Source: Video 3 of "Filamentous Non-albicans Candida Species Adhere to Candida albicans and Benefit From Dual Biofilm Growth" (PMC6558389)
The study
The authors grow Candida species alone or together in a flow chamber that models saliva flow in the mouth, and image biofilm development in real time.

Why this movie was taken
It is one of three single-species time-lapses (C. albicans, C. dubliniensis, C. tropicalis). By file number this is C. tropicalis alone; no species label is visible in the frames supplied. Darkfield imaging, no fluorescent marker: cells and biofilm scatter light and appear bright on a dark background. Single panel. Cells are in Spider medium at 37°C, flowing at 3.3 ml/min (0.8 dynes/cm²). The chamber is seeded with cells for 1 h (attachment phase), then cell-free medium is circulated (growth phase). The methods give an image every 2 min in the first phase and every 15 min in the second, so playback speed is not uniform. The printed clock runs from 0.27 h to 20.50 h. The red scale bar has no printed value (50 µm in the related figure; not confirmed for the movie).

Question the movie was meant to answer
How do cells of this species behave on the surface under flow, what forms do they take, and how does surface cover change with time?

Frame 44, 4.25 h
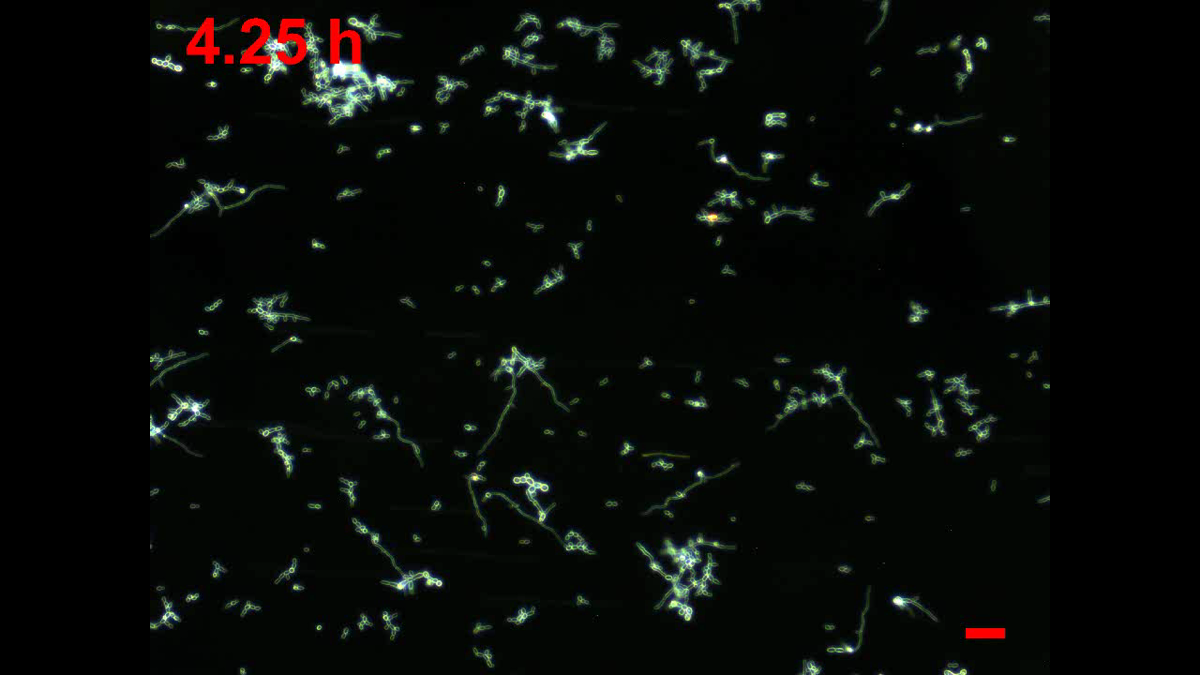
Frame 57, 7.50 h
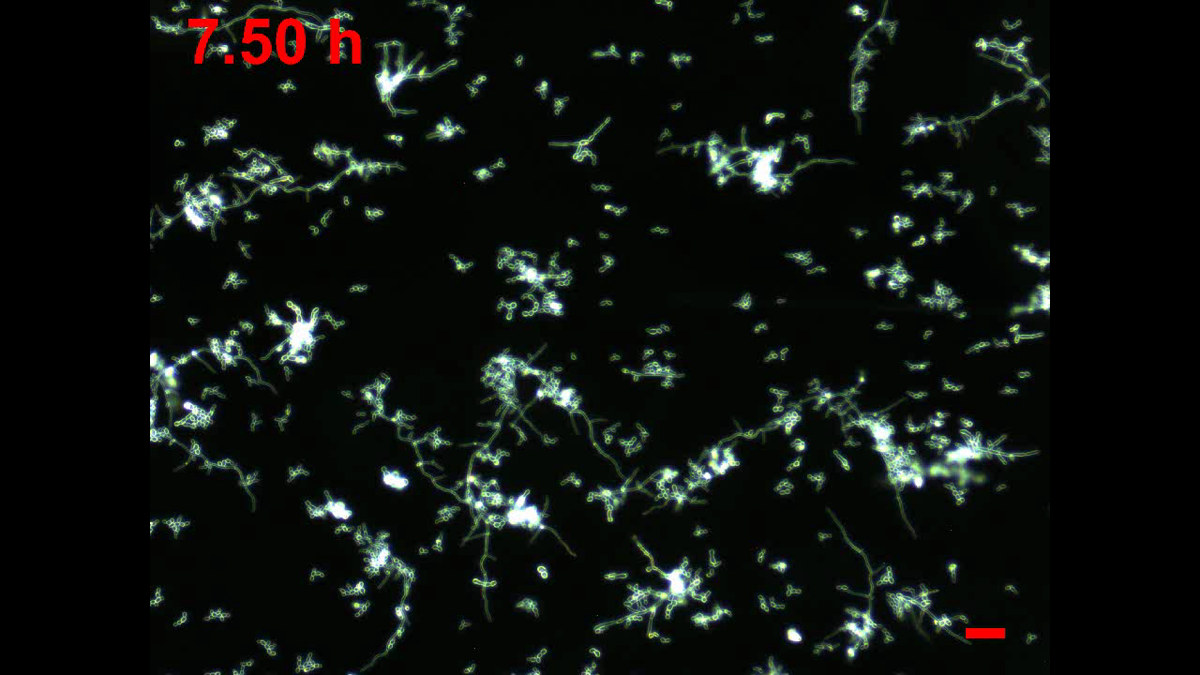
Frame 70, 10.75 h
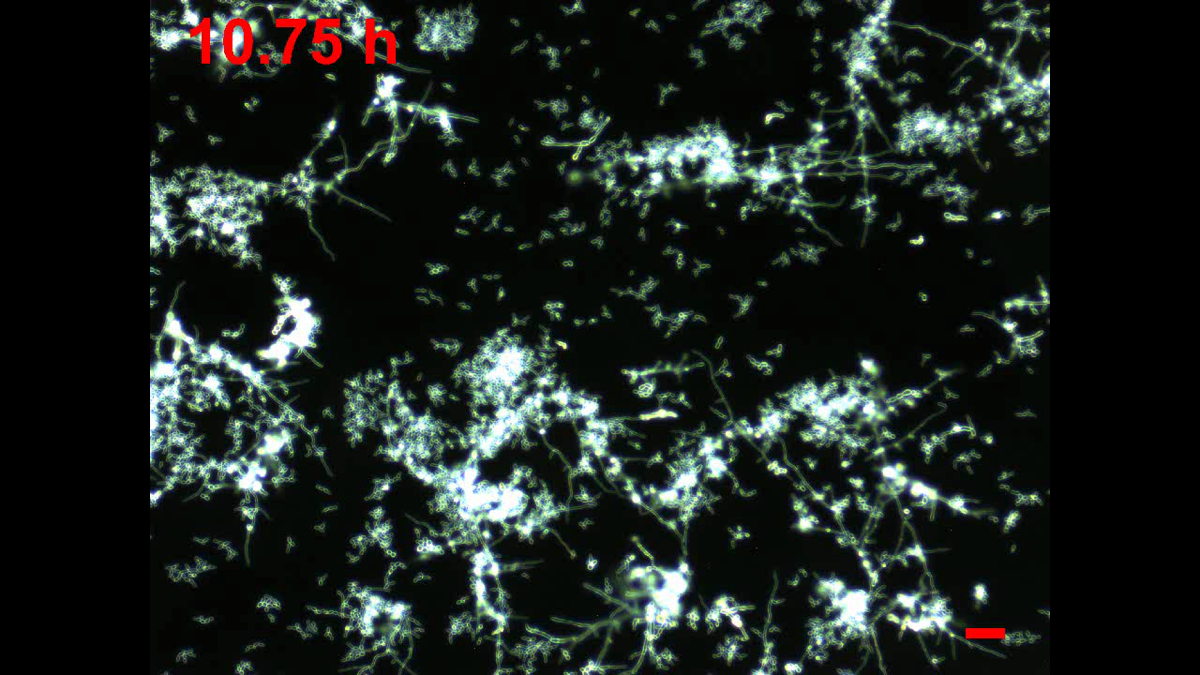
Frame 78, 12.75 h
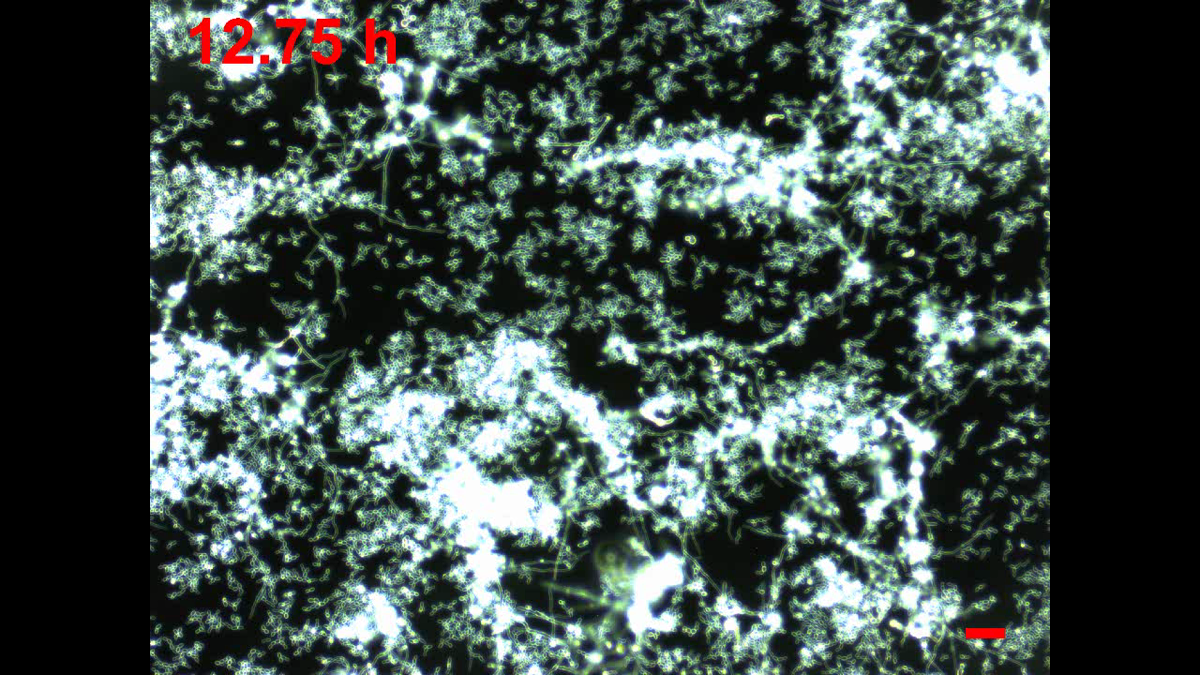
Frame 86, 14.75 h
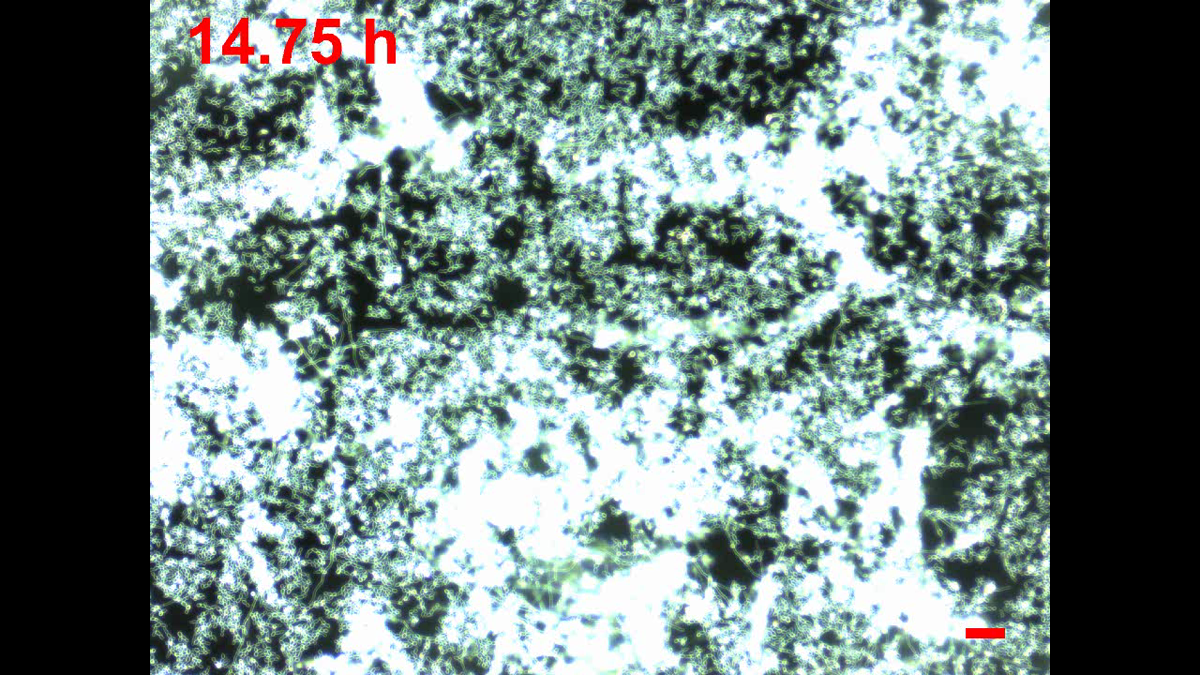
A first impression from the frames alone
Repeated field-wide exchanges replace yeast-form groups while thin filaments keep their positions. Seen: between neighbouring views most small yeast groups vanish, move or are replaced across the field, while the forked filaments keep their positions and lengthen (for example 4.00 to 4.25 h). My earlier measurements gave about 80-99% of thin filament length retained in most steps from 4.25 to 9.25 h, against about 33-62% of small yeast groups. Known: C. albicans germ tubes adhere more strongly than yeasts. Inference: shear selects for form, so a minority of filamentous founders ends up organising the biofilm. Filament age, lower drag, or landing of new yeasts on old sites could explain part of the difference.

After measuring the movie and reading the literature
Sudden sweeps replace yeast clumps, spare filaments
In one film labelled Candida tropicalis growing under flow, nearly half of the small cell groups in view are swapped in each of 14 separate 15-minute steps, while about two dozen thin filaments mostly stay fixed (kept in 71 of 81 checks, against 561 of 1433 for small groups).

What cannot be tested here comes first: flow was not logged, shear was not varied, the film has no species marker, and it is one field of one run. The cause is therefore inferred.

Cells on the chamber floor come in two visible kinds. Most bud into short chains and clumps. A few start as small round cells and send out one thin, unconstricted tube. During seeding nearly everything stays put (0.89-1.00 per step to frame 34).

From 2 h the field changes in bursts. In 14 steps up to frame 65 a median 45% of objects vanish and as many appear; in 20 others turnover is 4-6% and area grows 1.14-fold. The picture does not shift. Many newcomers are already multi-cell though the medium is filtered, so they probably came from upstream surface. A bubble, pump or valve disturbance is a guess.

Over those 14 steps small groups are kept 561 of 1433 times, and objects carrying a thin filament 71 of 81; filaments do better in 14 of 14 steps and in each of five size bins. The 81 checks are repeated looks at 24 sites; taking each once gives 20 of 24. Two sites were never kept, and 18 of 35 of the largest groups without thin filament stayed too. At the first burst there is only one clear filament, and a looser cut gives 9 of 22. Past frame 66 saturation ends the measurement.

Age has no effect among 131 objects at the first burst, but these were almost all non-filaments. The mixed film repeats the contrast, white C. tropicalis against red C. albicans, with form and species confounded; three films without C. tropicalis show no such exchange.

So filaments hold better here, but "shear selects for form" stays unproved. Steady flow removes little between bursts, and the founders may be a distinct cell type. Small founders were over-represented among lasting sites at frames 20 and 26, not at frame 14. Fig. 2B shows that this C. tropicalis can filament, which makes contamination less likely. That filaments organise the later biofilm was seen by eye only.

The paper already reports that 20-30% filament while yeast clumps detach, and plots smooth detachment and coverage. In what I read it gives no bursts and no retention by form. Stronger hold of hyphae is known in C. albicans, as is seeding from upstream. This is a counted case of a known kind, probably paced by the apparatus.

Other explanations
1. Stage, focus or splice artefact: against, registration within 0.6 px and filaments in place. About 0.03.
2. A few old, early-attached founders: no age trend among objects in general, but the filament result rests on 24 sites, a few counted up to 11 times. Counting each site once still gives 20 of 24. As main cause about 0.1.
3. Lower drag or size: against as sole cause, gap remains in every size bin, and in Video 5 big white groups are kept less while big red bodies are kept 0.98. Height above the floor not measured. Contributing about 0.3. Against my reading: among the largest groups without thin filament 18 of 35 stay.
4. New yeasts landing on old sites: 0.08-0.16; corrects group retention downwards, so enlarges the gap.
5. Cell type rather than form: the four founders I followed begin as small round cells that send out an unconstricted tube, resembling germ tubes in Videos 1-2. Fig. 2B shows this paper's C. tropicalis making some filaments in Spider medium, which favours a C. tropicalis minority. Another species about 0.2.

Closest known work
PMC6558389 (source, opened) is nearest: same film and species, yeast clumps detach and a minority filaments. Left as new: detachment comes in field-wide bursts matched by arrivals, and a per-object count of retention by form.
PMC6707306 (opened, passages): C. albicans in the same kind of flow system; hyperfilamentous mutants detach less; differs in species, 23 C, and strains compared instead of forms in one field.
PMC5715965 (opened, passages): C. albicans, same apparatus with pulsation damper; colonies arise from cells detached upstream; hyphae detach too.
PMC7595616 (opened, passages): C. albicans germinated cells hold up to 56.8-fold more strongly than yeast; mechanism, other species.
PMC13365467 (search listing only, not opened): yeast versus filament adhesion to plastic across Candida.

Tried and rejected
Stage drift, chance re-landing, size alone, age of objects in general.
Against or weak: image-correlation score for filaments falls to 0.70, 0.59, 0.23 at exchange steps, below the overlap score, and to 0.44 in late quiet steps too, because new growth changes the patch; overlap may in turn flatter large objects in a filling field. In Video 5 red bodies <14 px were kept 3 of 14 and >=30 px 32 of 32, which fits form within C. albicans, but white bodies <14 px did better (4 of 6) than white >=30 px (0.36 of 14), and in Video 4 short red bodies were kept 0.91 of 68. Mixed red-white bodies >700 px in Video 5 were kept only 0.63 of 35. Tip growth rates and later biofilm organisation were not measured.

